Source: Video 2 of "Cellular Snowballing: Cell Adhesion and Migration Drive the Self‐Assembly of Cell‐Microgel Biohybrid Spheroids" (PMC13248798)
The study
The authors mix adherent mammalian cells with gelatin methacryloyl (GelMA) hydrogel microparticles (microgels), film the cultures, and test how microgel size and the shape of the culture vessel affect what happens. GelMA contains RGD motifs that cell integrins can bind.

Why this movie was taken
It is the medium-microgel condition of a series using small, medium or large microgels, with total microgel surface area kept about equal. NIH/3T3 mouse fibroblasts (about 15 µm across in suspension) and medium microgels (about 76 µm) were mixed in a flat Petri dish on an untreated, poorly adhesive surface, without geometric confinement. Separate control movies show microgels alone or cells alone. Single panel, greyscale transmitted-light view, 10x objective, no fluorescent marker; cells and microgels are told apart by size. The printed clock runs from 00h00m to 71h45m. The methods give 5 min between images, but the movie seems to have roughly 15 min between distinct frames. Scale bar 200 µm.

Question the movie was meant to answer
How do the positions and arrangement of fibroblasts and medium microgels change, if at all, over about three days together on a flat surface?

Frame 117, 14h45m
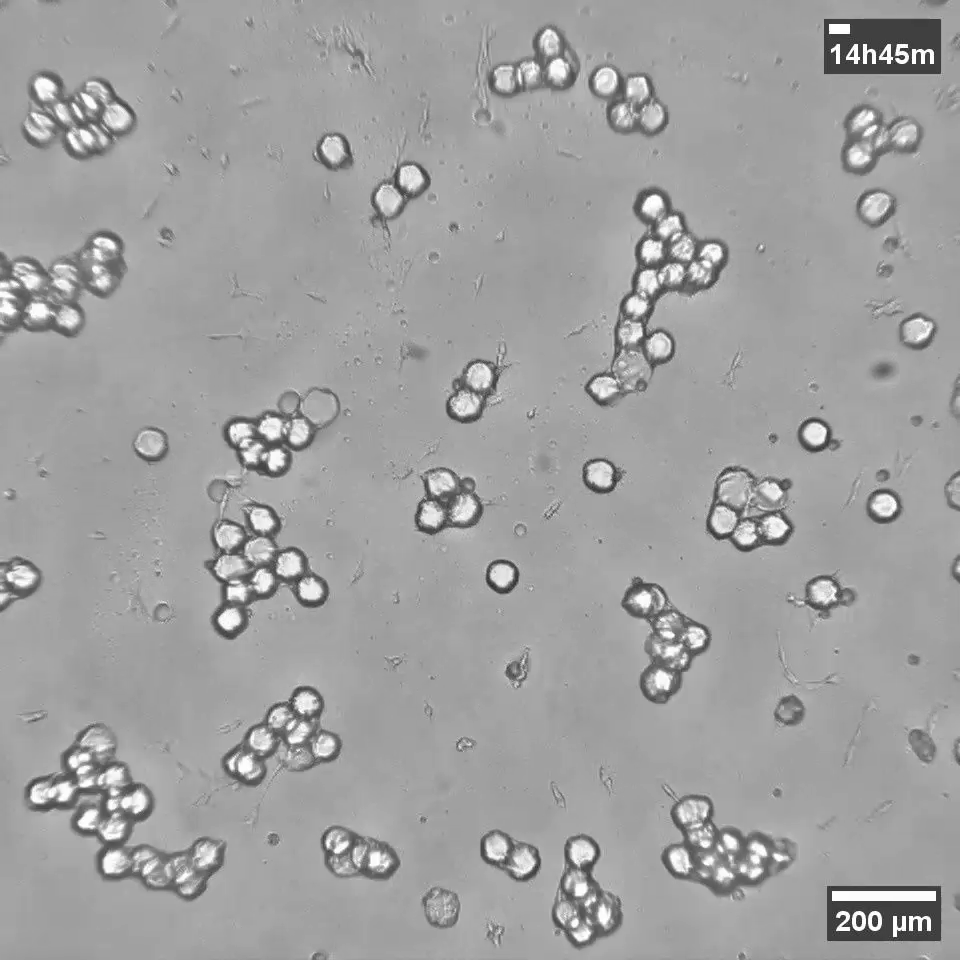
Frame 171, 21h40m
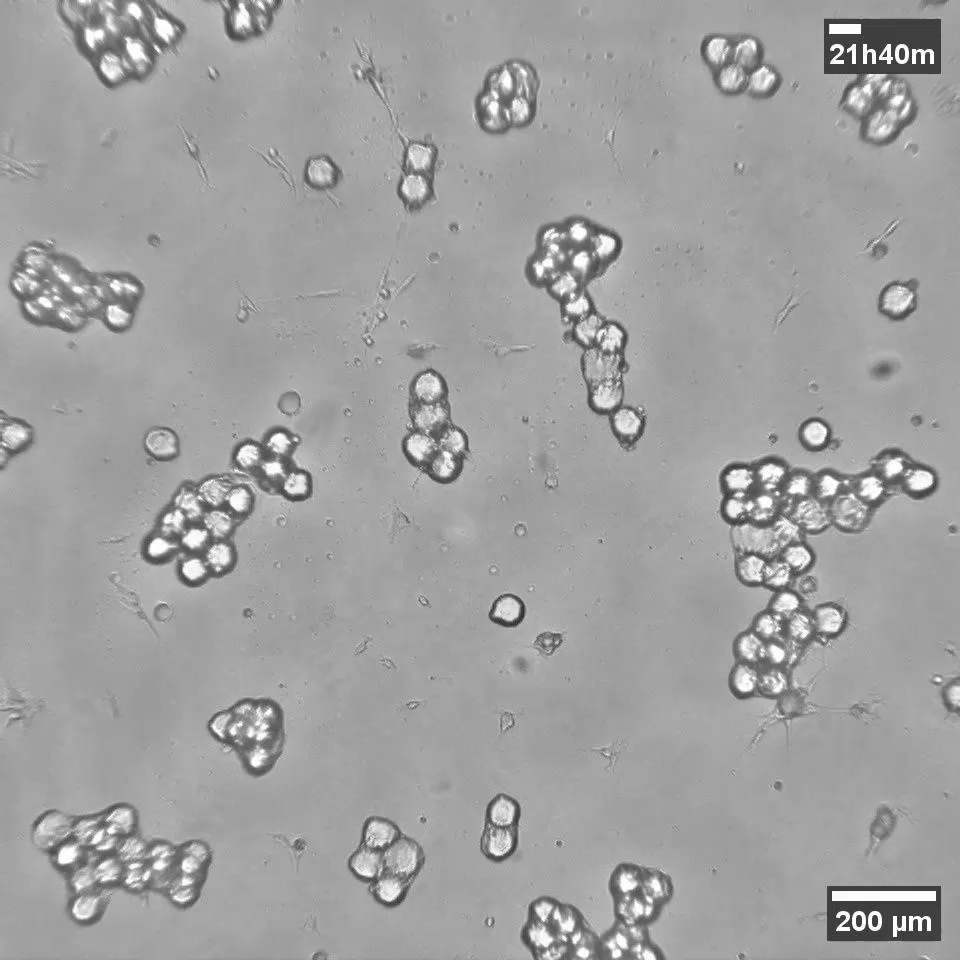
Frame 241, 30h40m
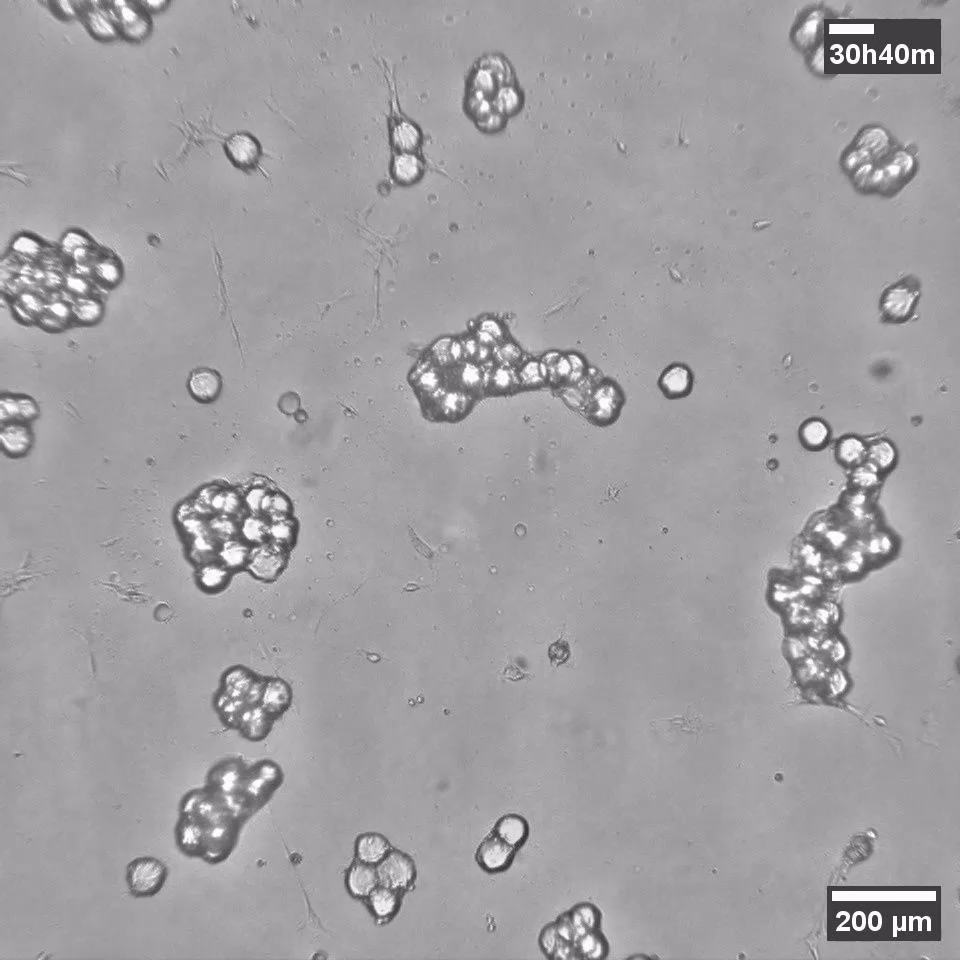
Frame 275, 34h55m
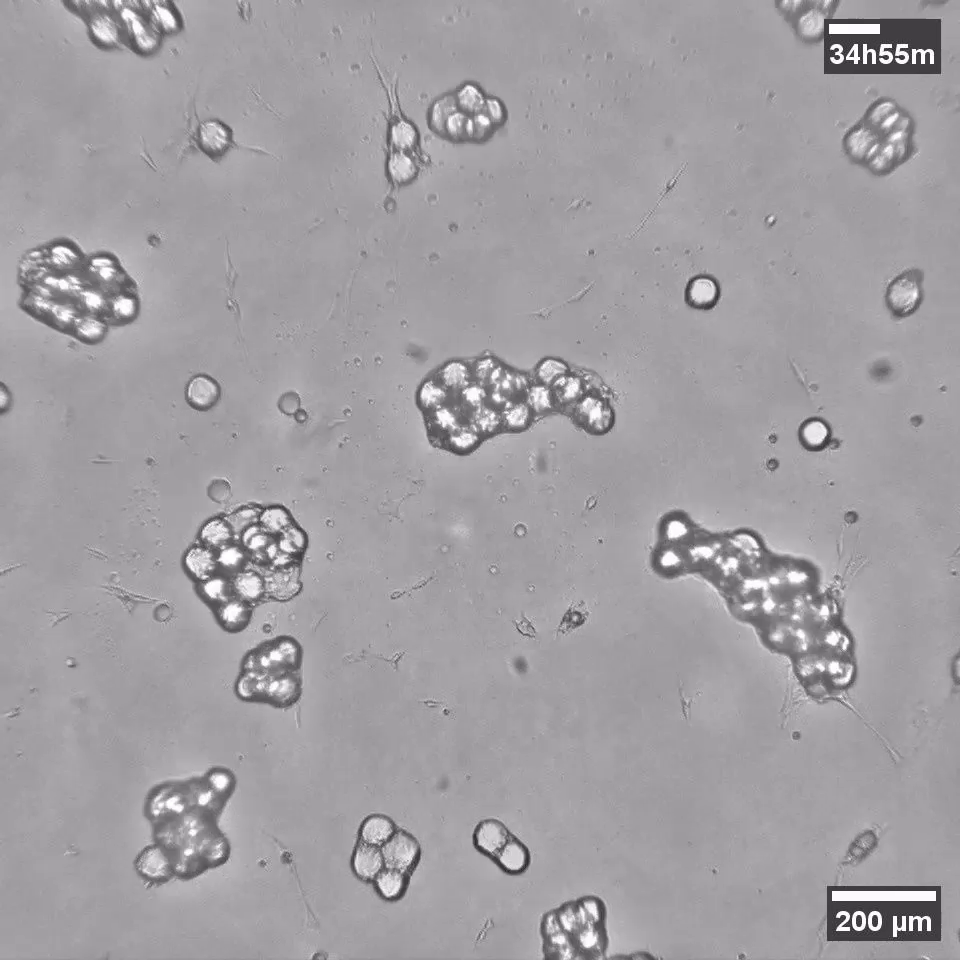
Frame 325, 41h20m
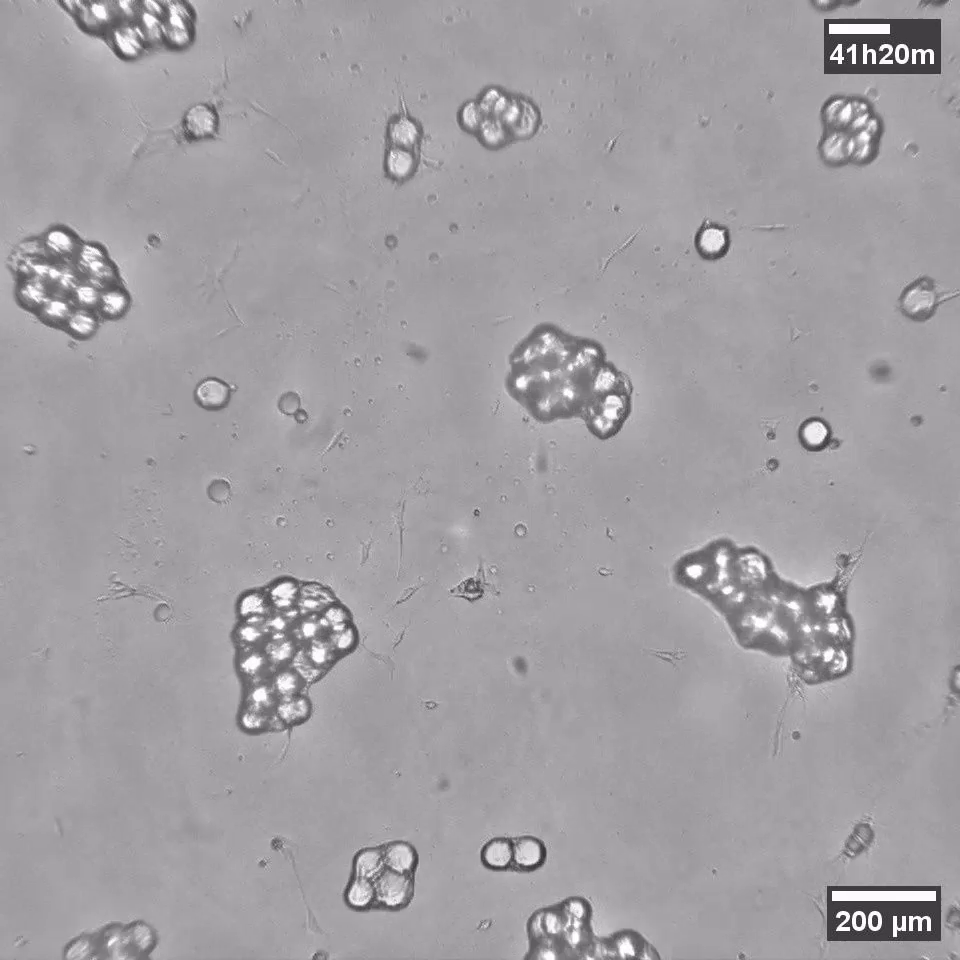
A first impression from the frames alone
A lone microgel travels like a crawling cell for about half a day, then stops for the rest of the movie. Seen: from about 21h40m to 32h40m this gel moves roughly 600 µm along a fairly persistent path, in fits and starts. It passes the central tail uncaptured. After about 32h40m it stays within a few tens of µm until 71h45m. Small bumps on its edge are visible while it travels (22h25m, 30h40m, 32h40m), and its outline looks smoother from about 34h45m. Established: gels of this size without cells do not move in the companion control. Inference: a few attached fibroblasts may carry a gel much wider than themselves at an average near 1 µm/min, within the usual fibroblast crawling range. The run may end when those cells leave, die or lose polarity. A self-propelled single gel would be a different transport mode from bridge-and-contract assembly and would set how often gels meet.

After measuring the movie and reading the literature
A lone gel bead hauled by hidden cells
One gel bead several times wider than a fibroblast wandered in place, then travelled about 0.7 mm across the dish in 11 hours and gradually settled, most likely because a few crawling cells were stuck to it; in a single comparable event, a bead parked for about 33 hours began to move roughly 20 minutes after a loose cell touched it.

No cell in this movie carries a label, so the key test, counting cells on moving and still gels, cannot be run. What can be checked is the motion.

The journey is real, for one gel. It covered 723 µm net between 21.7 and 32.7 h with straightness 0.84 and an average hourly speed of 1.44 µm/min. It slid round the tail of the central aggregate with a gap. Random step directions rarely give so long a displacement (p 0.00175 or less). Neighbours did not share its motion.

The first reader's start and stop do not hold. Before the run the gel was already moving at 1.12 µm/min but going nowhere; what appeared was direction. Afterwards it slowed over a day, from 0.5 to 0.2 µm/min. Edge bumps persisted until about 41 h, and roughness does not track speed, so bumps do not read out propulsion.

Cell haulage remains the best explanation. In the cell-free control, 66 of 66 gels moved less than 6 µm. A second gel kept its place from about 11 to 44 h, was touched by a loose cell at 43.9 h, moved about 20 minutes later and travelled some 160 µm in three hours. This is one event. Against it, the same gel was touched at least twice by cell-laden aggregates without leaving, and it later moved once with no clear cell on it. Contact alone is therefore not sufficient; perhaps a cell must transfer to the gel and also grip the dish, which is inference. In the large-gel movie 2 of 4 isolated gels travelled 217-339 µm, earlier and less far.

Why the first gel's motion became directed and why it faded are untested.

The source paper already holds the idea. It says cells attach to individual gels and move them around in the first hours, that propulsion needs cells touching the dish, and that it fades as those cells leave the dish. Figure S11 plots pooled gel trajectories; Figures 1-3, S7-S10 and S12 show no single-gel analysis. The nearest outside work, on Dictyostelium, shows still beads picked up on contact and cargo up to five times the cell's size (PMC6364505). What is left is one late, directed, slowly fading run of a single fibroblast-bearing gel: a tidy example of a known process.

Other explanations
1. Flow, stage drift or vibration: under 2%. Step-vector correlation of A with neighbours -0.10 to 0.18; gel B did not move during the run. Some neighbour templates may slip (that of gel B did), so B's ring track is the firmest reference. Small 2-4 px excursions of B before 44 h at frames 106, 164, 327 and 331 reverse in a frame or two; at 331 the global drift estimate shifts by about 2 px too.
2. A dish-attached tether or the aggregate hauling the gel: about 7%. The gel goes round the tail and beyond with no strand visible; a strand below resolution is not excluded.
3. Pushing by unattached cells: about 5% for A; more plausible for B's first short movement.
4. Unbiased walk that looked straight by chance: disfavoured (p 0.00175 or less), one gel only.
5. Tracking swap: excluded by eye.
6. Run ends because cells leave: not shown. Bumps persist.

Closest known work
PMC13248798 (source, opened): same mechanism and same data; cells move individual gels and trajectories are plotted. PMC6364505 (opened by passages): Dictyostelium; beads stay still until a cell touches, single cells carry 20 µm beads at about 4 µm/min and a roughly 40 µm particle about five times the cell's size, collectives move larger objects. Left as new: mammalian fibroblasts, a single gel of about 76 µm, one late directed run of about 0.7 mm at 1-2 µm/min after hours of undirected movement, then a slow fade. Other hits were seen as titles/openings only.

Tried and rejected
Drift, duplicate frames and tracker swaps as the cause. Co-motion with neighbours. Edge roughness as a cell counter: no relation to A's speed, and for B negative (rho -0.35) but contaminated by the particle stuck to it while still. 'Any cell contact starts motion': fails, 1 of 3 contact episodes of gel B. 'Bumps disappear when the gel stops': fails. Automatic census in the control gave link-swap outliers (5 of 80 tracks over 70 µm) as gels faded from focus; the per-gel tracker was used instead.

